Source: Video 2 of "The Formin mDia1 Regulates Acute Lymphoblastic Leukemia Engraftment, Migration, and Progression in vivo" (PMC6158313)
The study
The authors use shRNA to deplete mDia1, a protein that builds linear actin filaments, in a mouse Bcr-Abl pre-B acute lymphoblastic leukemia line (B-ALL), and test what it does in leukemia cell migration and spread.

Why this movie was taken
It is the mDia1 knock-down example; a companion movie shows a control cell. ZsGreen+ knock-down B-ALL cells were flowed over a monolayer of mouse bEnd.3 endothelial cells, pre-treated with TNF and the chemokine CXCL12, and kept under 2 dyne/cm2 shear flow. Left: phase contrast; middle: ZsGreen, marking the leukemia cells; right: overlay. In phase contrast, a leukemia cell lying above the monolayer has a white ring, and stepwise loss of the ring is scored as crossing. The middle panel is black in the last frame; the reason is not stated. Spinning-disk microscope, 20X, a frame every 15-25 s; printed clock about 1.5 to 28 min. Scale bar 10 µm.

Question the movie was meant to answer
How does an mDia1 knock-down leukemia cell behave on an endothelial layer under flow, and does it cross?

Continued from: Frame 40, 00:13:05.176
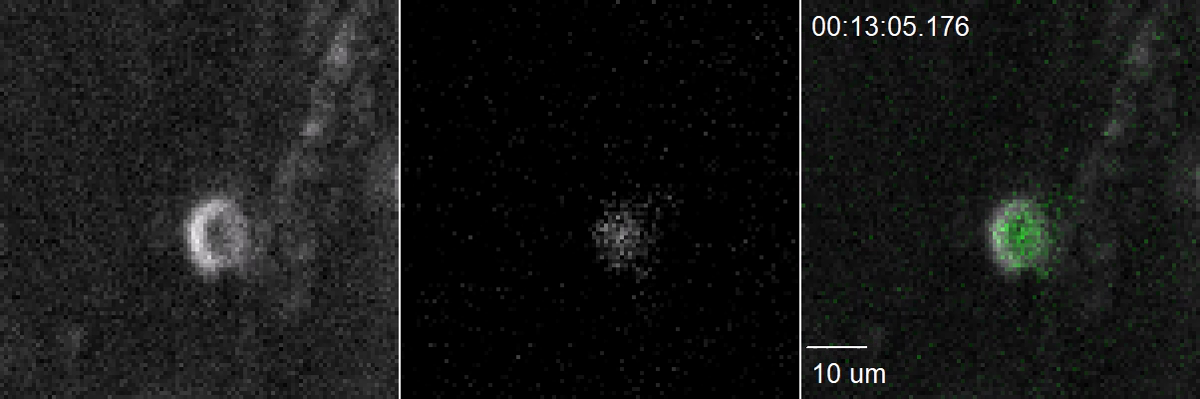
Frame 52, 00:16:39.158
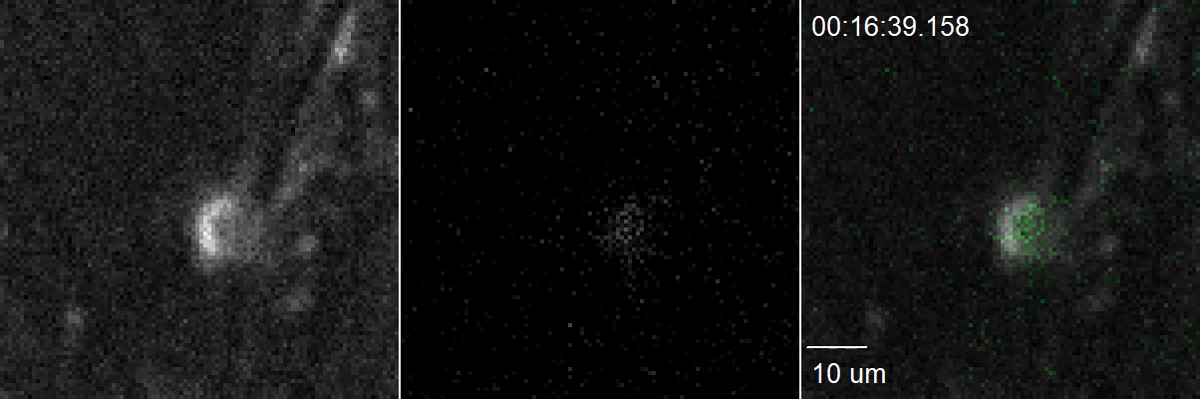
The mDia1-depleted leukemia cell may be pushing its ridge-facing side into the endothelial layer, while most of its body stays above. Focus cycles every minute or so, and this frame falls at the extreme where ZsGreen is faintest and the endothelium sharp, so the crescent now seen, with up to half of the ring missing, exaggerates the change. Between frames at the opposite extreme the change is smaller but real: the ridge-facing side of the ring was about two thirds as bright as the far side at 13:40 and somewhat over half as bright at 16:03, when only a couple of micrometres of rim were truly absent. ZsGreen extends into the grey, rimless area, so cytoplasm is there without a raised edge. This is a candidate for the first step of crossing; a front flattening on top remains possible.

The body has shifted only about 1 µm in 3.5 min. The dim ridge-side skirt has shrunk as the rim faded, as if the front were being absorbed into the flattening flank, and the thin opposite process has persisted without lasting extension. Branched actin can probably renew the front, while the force needed to draw in the body and nucleus may be limited, though one cell cannot assign this to mDia1 loss.

The neighbouring edge cell kept fading through successive focus cycles and was barely visible by about 14:50, so it has left the field or lost its ring; which is not shown.

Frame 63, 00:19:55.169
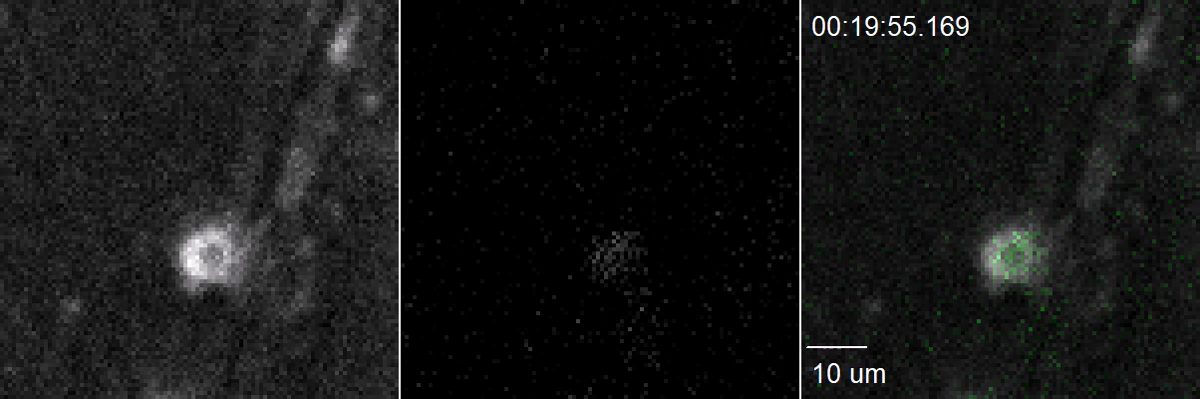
The mDia1-depleted leukemia cell has backed out of its apparent crossing attempt and is moving again on top of the endothelium. The ring was a crescent even at the brighter end of the focus cycle by about 17:00 and stayed so until about 18:43; its rim then began to return on the open side, and it now encircles the body with only a small notch, though the ridge-facing side is still dimmer, at about two thirds of the far side. The partial loss was therefore not lasting progress, but a flattened front or a shallow insertion that was withdrawn.

The skirt facing the ridge has gone. The thin process on the opposite side, short until then, lengthened from about 18:07, reached roughly 15 µm by 19:19 and is now patchy. After about 18:43 the body, nearly still before, moved some 4 µm in roughly the same direction, about 3 µm per minute. The process probably anchors ahead while rear integrin bonds release and myosin contraction pulls the body on. This leg runs the opposite way along the flow axis from the early crawl, so steady flow cannot have driven both, and at least one was probably active. Having no white rim, the process may lie partly beneath the endothelium or flat on top. The cell can thus still probe, switch fronts and relocate, but its bulk remains above.

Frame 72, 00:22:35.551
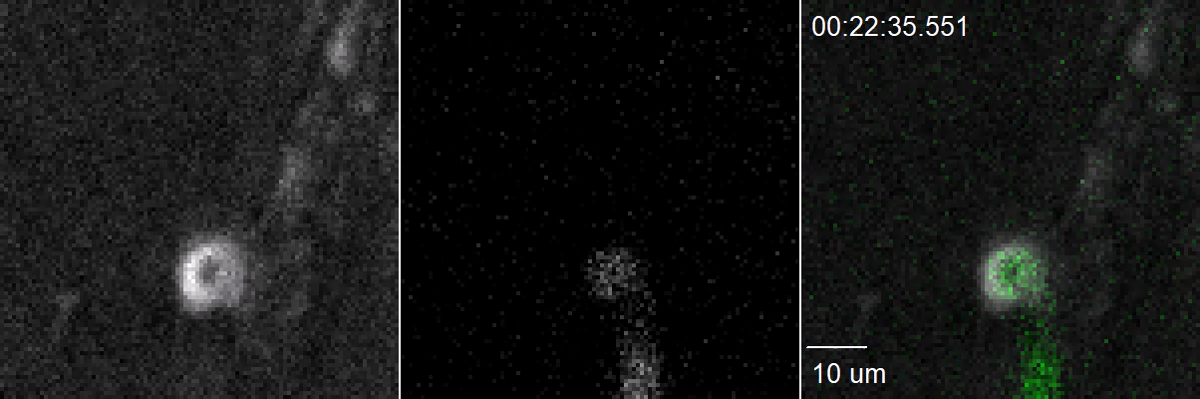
The mDia1-depleted leukemia cell creeps on slowly above the endothelium, behind a process it cannot or does not follow quickly. Its body has moved only about 3 µm toward the process in 2 min 40 s, mostly early on. The ring surrounds nearly all of the body, with a small notch persisting where the process leaves. That fits a narrow front lying flat or inserted under an endothelial edge while the bulk stays above, with no progressive ring loss.

From about 21:42 a much brighter ZsGreen mass enters the field beyond the process, advancing several micrometres until the two signals nearly join. Because the body keeps its size and ZsGreen, this is more likely a second leukemia cell than cytoplasm drained down the process, though that cannot be excluded. It persists across frames, so it is no passer-by, and it lacks a white ring, like the control cell of the companion movie once it has crossed. A phase-bright patch that had lain at that edge for several minutes faded between about 21:06 and 22:00, just as the ringless ZsGreen emerged beside it. This could be the newcomer losing its ring as it crossed, but the patch lay almost wholly outside the field, so the crossing itself was not seen. Some faint signal I assigned to the process may belong to this newcomer.

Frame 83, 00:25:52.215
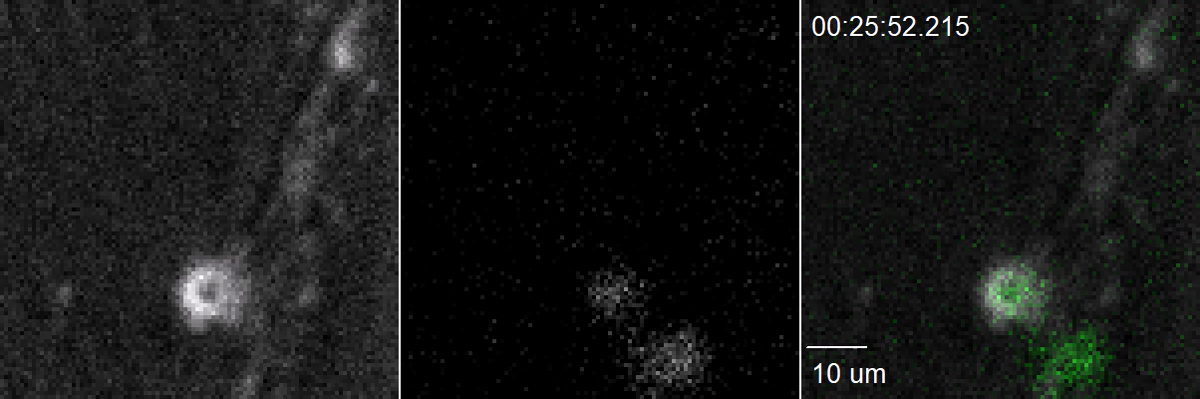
The mDia1-depleted leukemia cell remains held on top of the endothelium, creeping without crossing. Its body and ring have moved together by only about 3 µm in just over 3 min, about 1 µm per minute. The ring is weaker on the ridge-facing side, toward the newcomer, and still notched, but this fluctuates between frames with no further lasting loss. Some integrin turnover and actin-driven movement probably continue, but do not bring the body into the layer.

The newcomer now looks like a separate leukemia cell. Its narrow ZsGreen mass broadened, passed through irregular, pointed shapes and became a compact body about 12 µm wide, with only a dim gap or thin bridge to the ringed cell, which has kept its own size. This weakens the idea of cytoplasm draining down a process. Still without a white ring, it has a small phase-bright spot or streak at its trailing edge that has moved along with it since about 23:11. The control cell of the companion movie looks much the same after crossing: ringless, flat, changing between pointed shapes, with a phase-bright spot at its rear. The newcomer is therefore probably crawling beneath the endothelium. If so, some ZsGreen+ knock-down cells can cross, although its entry was not seen and lying flat on top is not excluded.

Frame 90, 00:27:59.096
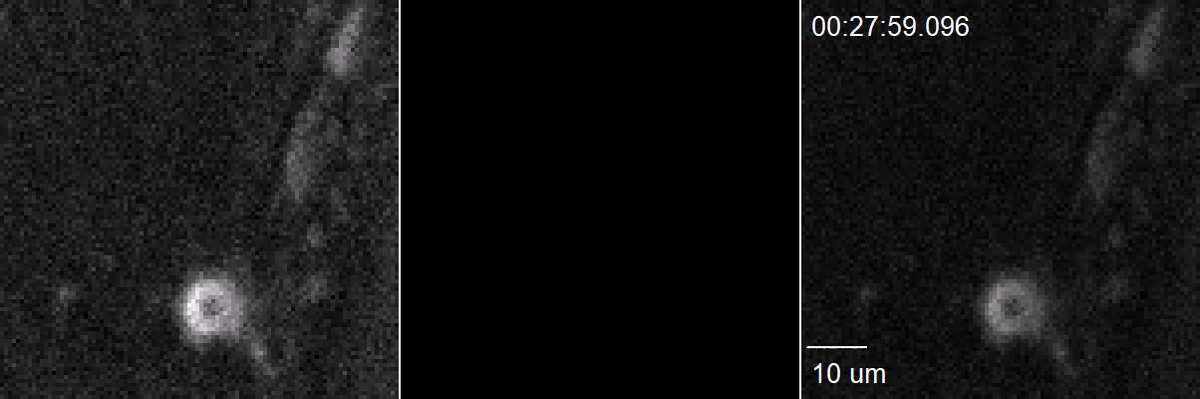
The mDia1-depleted leukemia cell ends the movie about 25 min after arrest, still attached on top of the endothelium and not having crossed. Body and ring have crept together by about 2.5 µm in 2 min, mostly before 27:05. The ring is continuous, though its ridge-facing side is still only about two thirds as bright as the rest, much as it was by 20 min, so that weakness was not progressive loss. The lack of ZsGreen in this last frame affects the whole channel and is not evidence of cell loss.

The newcomer kept reshaping between broad and compact forms and shifted a few micrometres until 27:41, without gaining a white ring, so it is still probably beneath the monolayer. The phase-bright streak at its trailing edge moved with it and now lies as a short strand between it and the ringed cell. It is therefore more likely the newcomer's rear, or endothelial margin lifted there, than a process of the ringed cell.

This ringed cell can arrest, crawl and probe, but repeatedly fails to bring its bulk through, perhaps because linear actin is limiting. The companion control cell lost its whole ring within about 5 min of arrest. One cell of each kind cannot prove the cause; counts of many cells must decide.

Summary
TNF-treated endothelium probably captures B-ALL cells through adhesion molecules such as VCAM-1, while CXCL12 activates leukemia integrins. Crawling and crossing then need actin-driven protrusion and enough force to move the body and nucleus.

No leukemia cell was present at 1:28. By 2:21 an mDia1 knock-down cell had been captured, and by 2:39 it was firmly arrested. It extended a protrusion at 3:50, with a narrow gap in its ring, crawled at about 5-6 µm per minute, closed the gap by about 5:40 and nearly stalled by 6:31. While stalled it sent a rimless process about 12 µm along an endothelial ridge (from about 8:00), withdrew it, then held short fronts on two sides. The ring's ridge-facing side weakened gradually, was a clear crescent from about 17:00 to 18:43, then partly recovered as the cell crept back the other way, about 13 µm by the end. At 27:59 a continuous ring still surrounded it. Actin built by Arp2/3, residual mDia1 or other formins could explain the retained probing.

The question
The tracked knock-down cell arrests, crawls slowly and probes the endothelium repeatedly, but does not complete crossing within about 25 min. The movie answers this clearly for that cell: its ring is nearly whole at 3:50, partly lost around 17:00-18:43, and continuous at 27:59, though dimmer on one side. The missing ZsGreen at 27:59 does not alter this, because the score rests on the phase ring. In the companion movie the control cell arrested by 1:41, pushed a dim, rimless ZsGreen lobe past its ring from 4:03, and had lost the whole ring by 6:26. The knock-down cell made similar rimless protrusions, so what it lacks is completion rather than adhesion or a first attempt. T cells lacking another formin, FMNL1, fail at the same step in this kind of assay (PMC7308091), while mDia1-null T cells show impaired LFA-1-mediated adhesion and transmigration (PMC3832380).

For knock-down cells in general it answers only partly. A ringless ZsGreen cell entered at about 21:42 and had probably already crossed. Without many scored cells and a measure of depletion, the failure cannot be attributed to mDia1 loss.

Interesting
1. The cell reversed its course: it moved one way until about 6:00, barely shifted until 18:43, then went back, ending about 4 µm from where it had been at 3:50. A flow smear at 1:45 suggests that the two legs had opposite components along the flow axis, so steady drag cannot explain both and at least one was probably active crawling. Fairly sure, if flow kept one direction. Test: record flow direction, stop flow, and inhibit Arp2/3 or myosin.

2. Ring loss was reversible. The early gap, and the later crescent that followed the long process, may be shallow insertions that failed when the nucleus or bulk had to follow, or merely flattened fronts. Focus cycling exaggerates the crescent in single frames, including 16:39, but it persists at the brighter end of the cycle. The reversal is fairly certain, its cause is not. Test: confocal z-stacks with labelled junctions and leukemia nuclei, comparing control, knock-down and shRNA-resistant mDia1 rescue.

3. The ringless newcomer reshaped repeatedly between about 21:42 and 27:41 and carried a phase-bright spot at its rear, as the control cell does after crossing; a phase-bright patch at the field edge faded as it appeared. It is probably crawling beneath the monolayer, suggesting that some cells cross through residual mDia1 or another route. Moderate confidence, since its entry was unseen. Test: a wider field, z-stacks, and single-cell mDia1 staining after tracking.

